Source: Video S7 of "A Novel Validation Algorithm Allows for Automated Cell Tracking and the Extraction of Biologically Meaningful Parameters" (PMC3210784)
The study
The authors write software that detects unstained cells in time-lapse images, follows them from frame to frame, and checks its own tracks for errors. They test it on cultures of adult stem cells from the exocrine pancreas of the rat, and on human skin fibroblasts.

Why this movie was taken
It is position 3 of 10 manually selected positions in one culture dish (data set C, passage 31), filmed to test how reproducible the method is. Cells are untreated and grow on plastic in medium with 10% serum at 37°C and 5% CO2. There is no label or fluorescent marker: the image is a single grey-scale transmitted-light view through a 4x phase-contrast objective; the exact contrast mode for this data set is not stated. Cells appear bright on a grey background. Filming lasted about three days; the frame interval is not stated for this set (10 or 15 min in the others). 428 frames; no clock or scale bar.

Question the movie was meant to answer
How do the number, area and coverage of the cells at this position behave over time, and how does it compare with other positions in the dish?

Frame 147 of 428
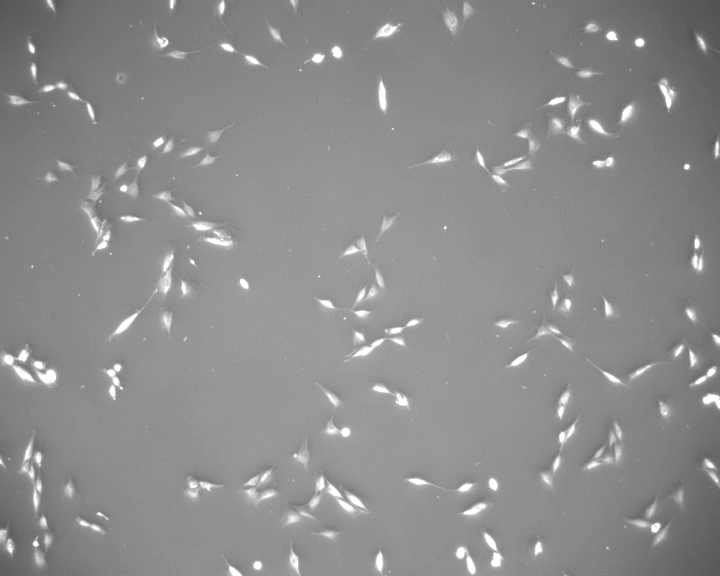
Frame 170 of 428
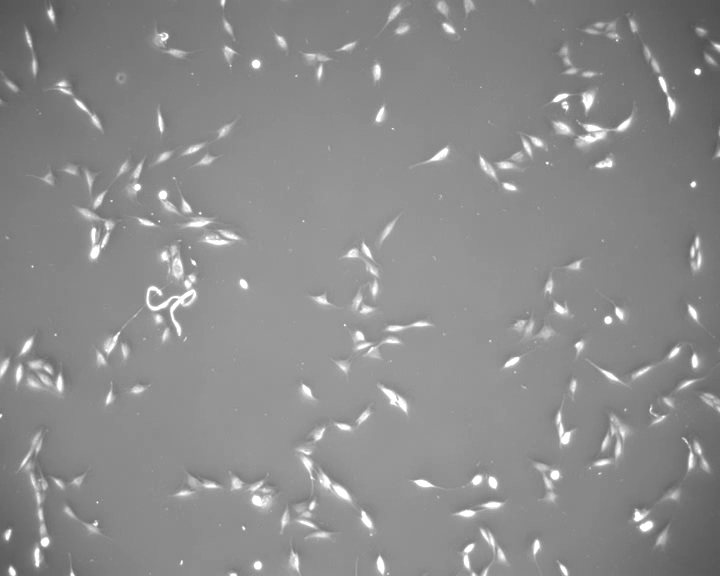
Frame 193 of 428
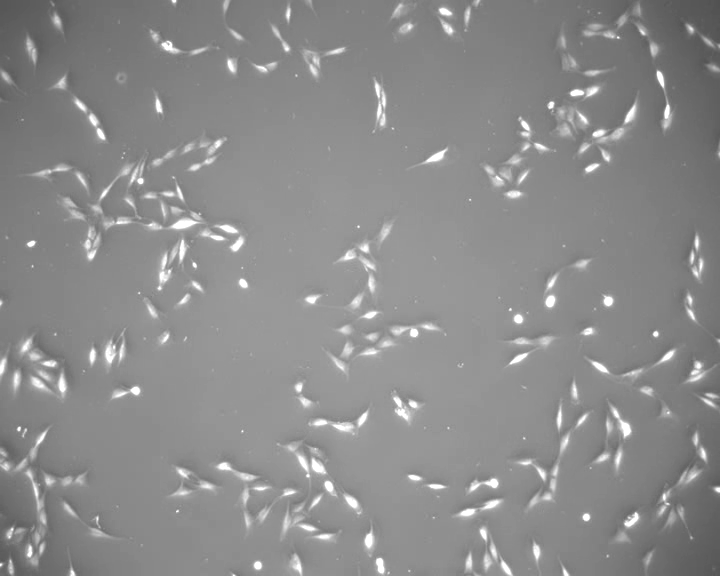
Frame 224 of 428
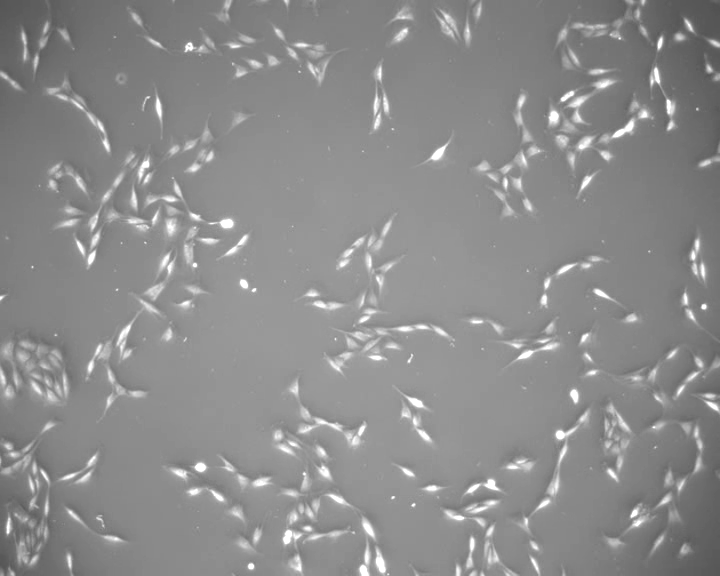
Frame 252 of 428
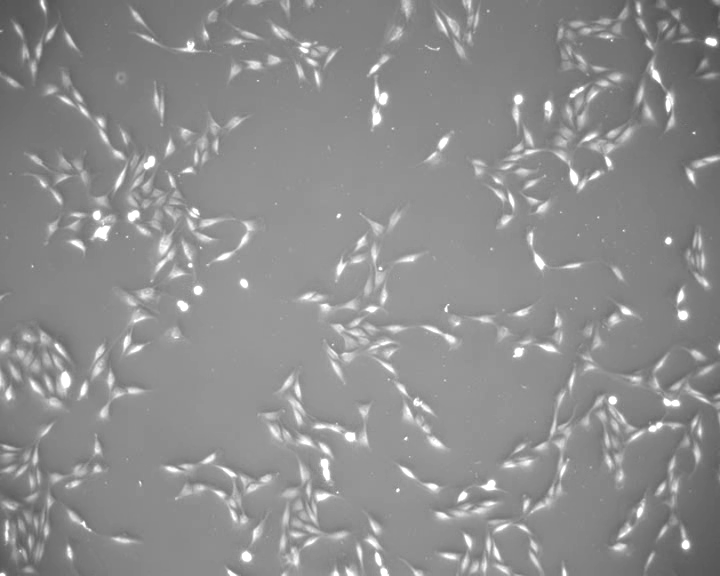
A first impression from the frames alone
One isolated family keeps a group division rhythm for about five rounds, and the rhythm may be slowing. The sampled frames and notes show rounding or dividing cells in this family near frames 123, 184-193, 245-252, 318-320 and 391-403. The intervals are roughly 60-65 frames at first and 70-80 later, about 10-11 h rising to about 12-13 h if filming was even. The notes report sister synchrony here, but not a pulse that persists over generations in one clone. Inherited cell-cycle timing is known in other lines and would explain it. A lengthening period while local space stays open would point to inherited or medium-wide slowing rather than local crowding. The sampling gap of about 12 frames makes both synchrony and slowing provisional, and neighbours may have joined at the fork.

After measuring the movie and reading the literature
One cell family divides in step five times
In one family of rat pancreas stem cells followed from a single founder, the cells divided nearly together in four successive waves after the founder's own division, with the later waves further apart in time, much as the source paper already shows for other cultures.

What could not be tested comes first. Only one family was followed fully. No sister or cousin correlation was computed, no second pedigree completed, and kinship was not separated from contact. Three isolated candidates in other movies, sampled every 11 frames, gave no clear pulse. The cause of the rhythm is therefore inferred.

What is seen holds firmly. A single spindle stands alone near the top of the field and divides at about frame 121; a body clinging to it near frame 60 is debris. Its two daughters divide at about 182 and 189, four granddaughters at 248-255, eight cells at 322-333, and 13 of an expected 16 at 391-410: 28 of 31 divisions. Spread within a round is 3-6 frames. Equal-sized groups of other mitoses in the same windows spread over 19-21 frames, so this is not dish-wide synchrony.

In all four movies opened, divisions close in space recur at about one cycle length; time shuffling of the pooled data abolishes this, and it fades by 70-100 px. Patches of kin in phase would give that. Simulation shows that independent cycles with about 4% variation suffice for the clone's tightness and 10% does not. Coupling is not required, but is not excluded.

The slowing is a step: 64.5 and 66 frames, then 74.5 and 73. In the pooled fields the recurrence lag lengthens with local coverage and hardly with time at coverage below 0.55, which favours crowding over a medium-wide change. Lengthening over time is clear in this movie, S5 and S8, but not in S10, and one dense bin, frames 225-275, gave a short lag of 68.9+-4.2 against the trend. For this clone crowding fails: it sits in sparse ground where the pooled lag is about 66. A lone neighbour also took about 82 frames in sparse ground. The clone's excess of 8 frames is within the fitted width of about 9-10, so its cause stays open.

The source paper already draws a level five-round tree in set B (Fig 12B), small sibling differences (Fig 12C) and life times lengthening from 12 to 20 hours (Fig 11B), attributed to contact inhibition. Figure S1, cited for this data set, was not listed and remains unopened. Cycle similarity up to second cousins is known in other cells (PMC7018508). What remains new is one example in set C and a density-matched comparison. Full pedigrees of several isolated clones at low coverage would settle the open part.

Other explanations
1. Medium-wide slowing: no change with time at matched coverage in pooled data, but coverage below 0.4 after frame 275 had too few pairs to test, and both sparse families seen near the top (this clone, and the lone neighbour at ~82 frames) were slow; ~15%. 2. Clone-specific slowing carried by the family: compatible with 74.5 and 73 frames in sparse ground, but absent in rounds 2-3, and n is one clone; ~20% as a contributor. 3. Active coupling between touching cells: not needed, not excluded; fall-off with distance cannot separate kinship from contact; ~10%. 4. Field-wide synchrony after passage: against, unrelated mitoses have SD ~19-21 frames; ~2%. 5. Mixed founders at the fork: no outside cell seen entering in rounds 1-4; <5% there, ~15% that 1-2 of 13 round-5 events belong to neighbours. 6. Uneven frame timing: cannot explain a lag that differs with coverage in the same time window; a small gap near frame 383 is possible.

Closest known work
Nearest: PMC3210784 (source, opened): same cells, a level multi-round family tree and a lengthening life time, in sets A/B instead of C. Left as new: one five-round example in set C and a density-matched comparison, both small additions. PMC7018508 (opened at passages): cycle lengths correlated up to second cousins in neuroblastoma and mouse ES trees 5-7 generations deep; explained by inherited size and cycle speed; correlation analysis, other cells. PMC10313040 (opened at passages): drug-synchronised HeLa desynchronise at a rate set mainly by cycle variability; population, not one clone. Abstract openings only: PMC6564046, PMC12271079, PMC13624361.

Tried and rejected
Against or weak: 3 isolated candidates in other movies, sampled every 11 frames, gave 0 clear pulses (one merged into crowded neighbours, one stayed undivided very long, one had a slow daughter line). S10 lag did not lengthen clearly, and the early lag for the main movie was poorly fitted (50.0+-7.9, at the fit bound). Coverage 0.70-1.0 at frames 225-275 gave 68.9+-4.2, against crowding. Packing within 18 px did not explain the clone's slowing. The mitosis detector misses about half the clone's divisions when cells touch and includes some non-mitotic bright cells (32 inspected), so it was used only for pooled statistics with a shuffled null. A suspected division at frame 60 was debris. A check failed on array shape and was rerun. Not run: a second full pedigree, sister/cousin correlation, kin versus non-kin at equal distance.

